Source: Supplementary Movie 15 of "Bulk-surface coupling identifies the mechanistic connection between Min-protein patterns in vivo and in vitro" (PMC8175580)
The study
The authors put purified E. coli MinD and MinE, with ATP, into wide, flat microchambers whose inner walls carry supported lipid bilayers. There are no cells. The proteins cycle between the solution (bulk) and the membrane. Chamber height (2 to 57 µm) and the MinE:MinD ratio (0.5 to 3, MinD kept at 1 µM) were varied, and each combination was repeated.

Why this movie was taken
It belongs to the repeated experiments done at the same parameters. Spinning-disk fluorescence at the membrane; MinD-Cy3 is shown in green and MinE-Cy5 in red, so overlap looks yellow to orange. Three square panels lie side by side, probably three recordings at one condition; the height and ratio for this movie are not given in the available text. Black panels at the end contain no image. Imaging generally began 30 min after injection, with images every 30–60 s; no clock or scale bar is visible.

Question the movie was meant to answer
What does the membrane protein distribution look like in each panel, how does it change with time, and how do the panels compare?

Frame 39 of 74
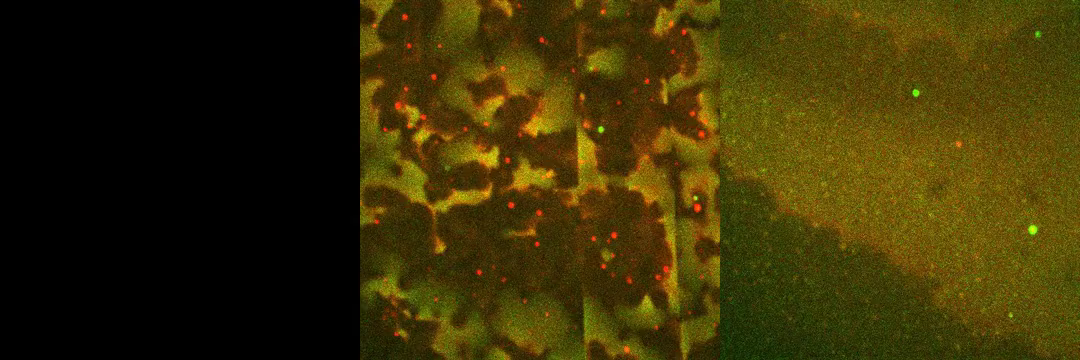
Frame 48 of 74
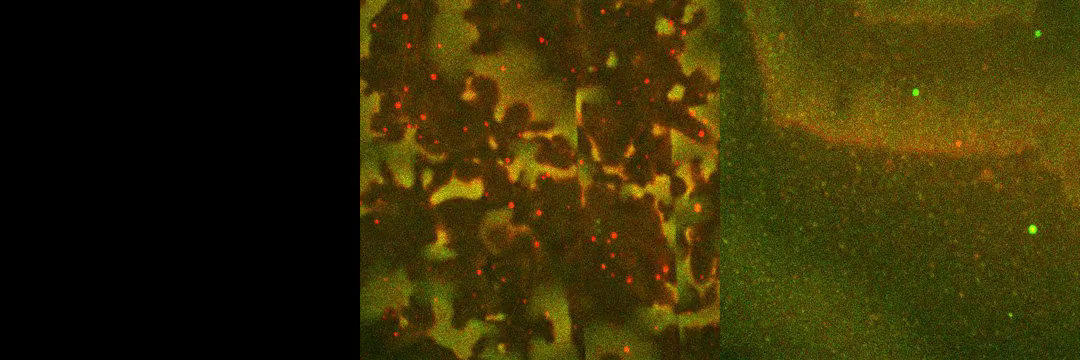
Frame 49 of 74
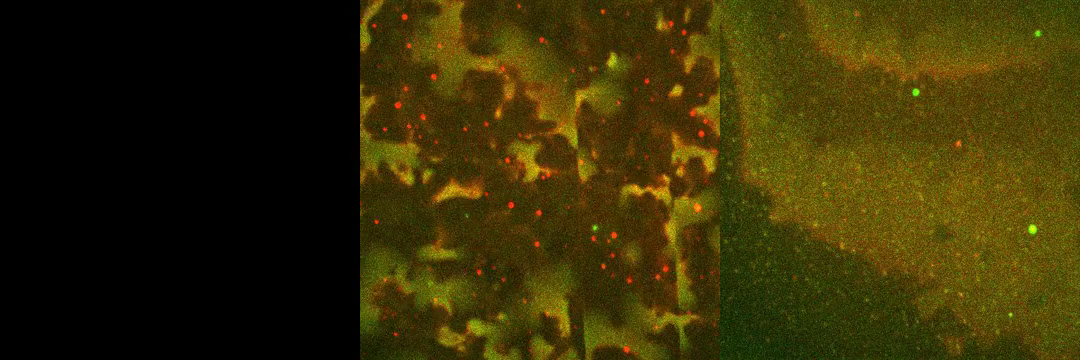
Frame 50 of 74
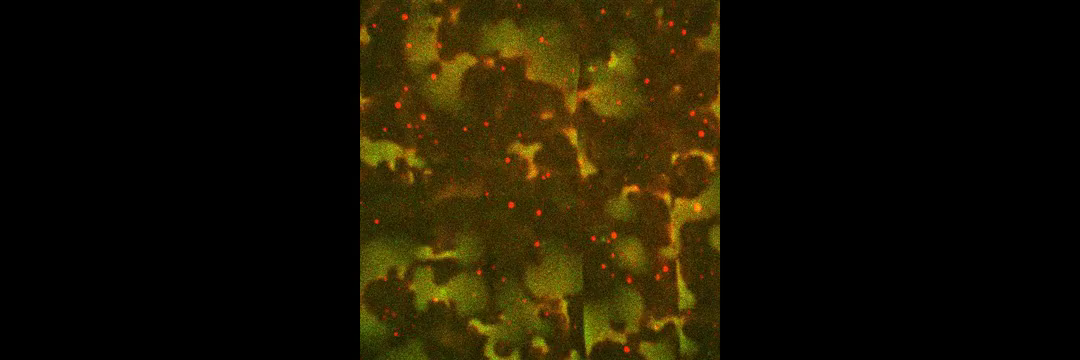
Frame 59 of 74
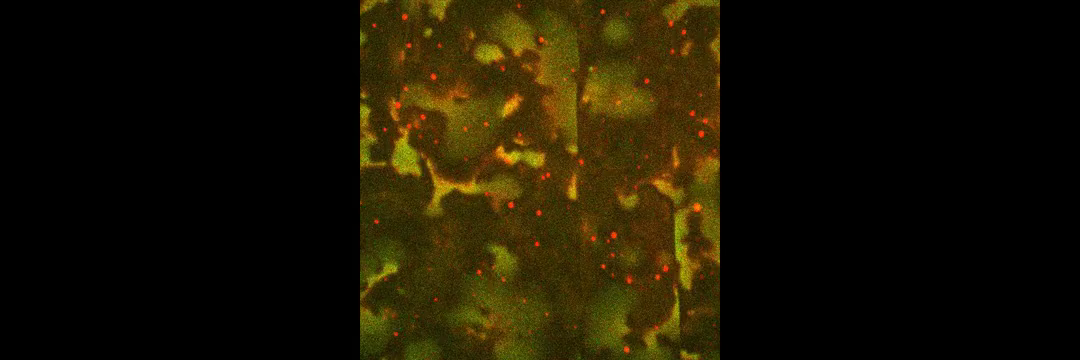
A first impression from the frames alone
Mobile MinD-rich particles drift the same way, suggesting slow bulk flow. Seen: a compact MinD-bright, MinE-poor particle appears in frames 38, 39, 40, 42, 46, 48, 49 and 52. Read by eye from the contact sheets, it moves steadily toward the lower edge by about 40% of the panel height, with little net sideways motion, and flickers between bright and faint. In frames 39 and 40 a second MinD-bright particle near the right border moves the same way by a similar amount. The MinE-rich puncta stay fixed, so this is not stage drift. Inference: these are MinD aggregates or MinD-coated vesicles carried near the membrane by residual flow, and they flicker as they leave and re-enter focus. Established: other work shows that bulk flow can bias Min wave direction, so an unnoticed flow could affect these patterns and the comparison between repeats. The notes treated puncta only as settled aggregates.

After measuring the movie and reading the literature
Two drifting MinD specks suggest slow flow
In one of three recordings shown as repeats, two bright MinD-rich specks drift the same way past motionless debris, which suggests that the liquid was creeping slowly, although flow was not measured directly and the protein pattern shows no clear response.

What could not be tested comes first. There is no direct flow measurement, no tracer beads and no focal stack. Repetition is untestable: other movies show panels at half size, and the detector missed particle A in Movie 12's copy of this same recording. One test came out against the wider reading: the pattern shows no clear response to a flow.

What is seen is narrower and solid. In one of three panels, two compact MinD-rich particles travel toward the lower edge. Particle A is secure at frames 38-40 and 46-53 and probably begins at frame 32; all 13 steps go down, 251 pixels in 21 frames, with 2 pixels net sideways. Particle B, near the right border, moves down in all 4 steps over frames 36-42, about 1.5 times faster. Compared with their own sideways wander, the displacements are 11.5 and 5.3 standard deviations, though the axis was chosen after looking and B has only four steps. All 25 fixed puncta stayed within 1.4 pixels. Shuffled frame order gave no comparable chains for A; B was linked by hand and failed the automatic tests. The first reader's observation is right, except that B moves faster.

The likeliest cause is slow bulk flow along the vertical axis, about 0.2-0.5 µm/s given the stated 30-60 s interval and a 307 µm field. Unequal speeds and flicker fit particles at different heights. This is inference from two particles; tilt sedimentation and transport by protein fronts remain possible, and aggregates cannot be told from coated vesicles.

Pumped flow is known to steer Min waves (PMC9883515). Here the whole panel does drift weakly upward, against the particles. But the bias vanishes right of the seam, where both particles travel, and other standing-wave panels have larger biases of both signs. A flow this slow should be weak beside protein diffusion.

The source paper, in the text and figures opened (Figs 1 and 3, Supplementary Figs 9 and 10), mentions no drift. It describes a rapid flush and a 30 min wait, and cites this movie as threefold multistability. Nothing moving was linked in the left or right panels, which does not prove still fluid. A possible residual flow in one of three recordings is a caveat, not a refutation: real motion, an ordinary probable cause, and no shown consequence. Tracer beads and raw data from all three repeats would settle it.

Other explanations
Independent Brownian motion: 11.5 and 5.3 sd against it; about 2%.
Stage drift: excluded by 25 of 25 fixed puncta; under 1%.
Chance linking of different particles: 0 chains in shuffles for A. The 41-45 gap or the extension to frame 32 could still join two particles (about 15%), but each piece moves down on its own, so the drift would stand.
Other net currents or forces (tilt sedimentation, thermal convection): not separable here; sedimentation alone about 8%. Evaporation or port leakage would be a driver of bulk flow, not a rival.
Transport by MinD fronts: motion continues through dark zones and about two oscillation periods (about 8 frames each), and fronts go both ways, but not excluded; about 10%.
Sliding of part of the bilayer: disfavoured by flicker and fixed puncta; about 4%.

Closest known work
Nearest opened: PMC9883515, Directing Min protein patterns with advective bulk flow, 2023. Same: MinDE on bilayers in flow channels; bulk flow steers patterns, downstream at low E:D (initial 2), upstream at high, either way between. Differs: deliberate pumped flow quoted in mm/s, at least 15 min allowed for response; no inadvertent flow or drifting particles in the passages read. What is left as new: two drifting particles in one published repeat, at well under 1 µm/s; no new pattern effect.
Source paper PMC8175580 (opened): no mention found.
Vecchiarelli et al. 2014 (PMC4116444; not opened, seen as a reference): title covers flow effects on Min patterning.
Three searches only, so absence in print is weakly tested.

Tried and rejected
1. Flow biases fronts: whole-panel upward asymmetry failed by subregion and against other panels.
2. Repeat in other movies: detector failed its positive control at half resolution; no conclusion.
3. More drifting particles: no automatic chain beyond A; B only by hand; after frame 53 A is lost among bright patches.
4. Left and right panels: 0 triplets each; the right panel's shuffles gave up to 2, and no positive control was run there.
5. Green-minus-red threshold gave many pattern-edge false positives; replaced by an isolated-spot test.

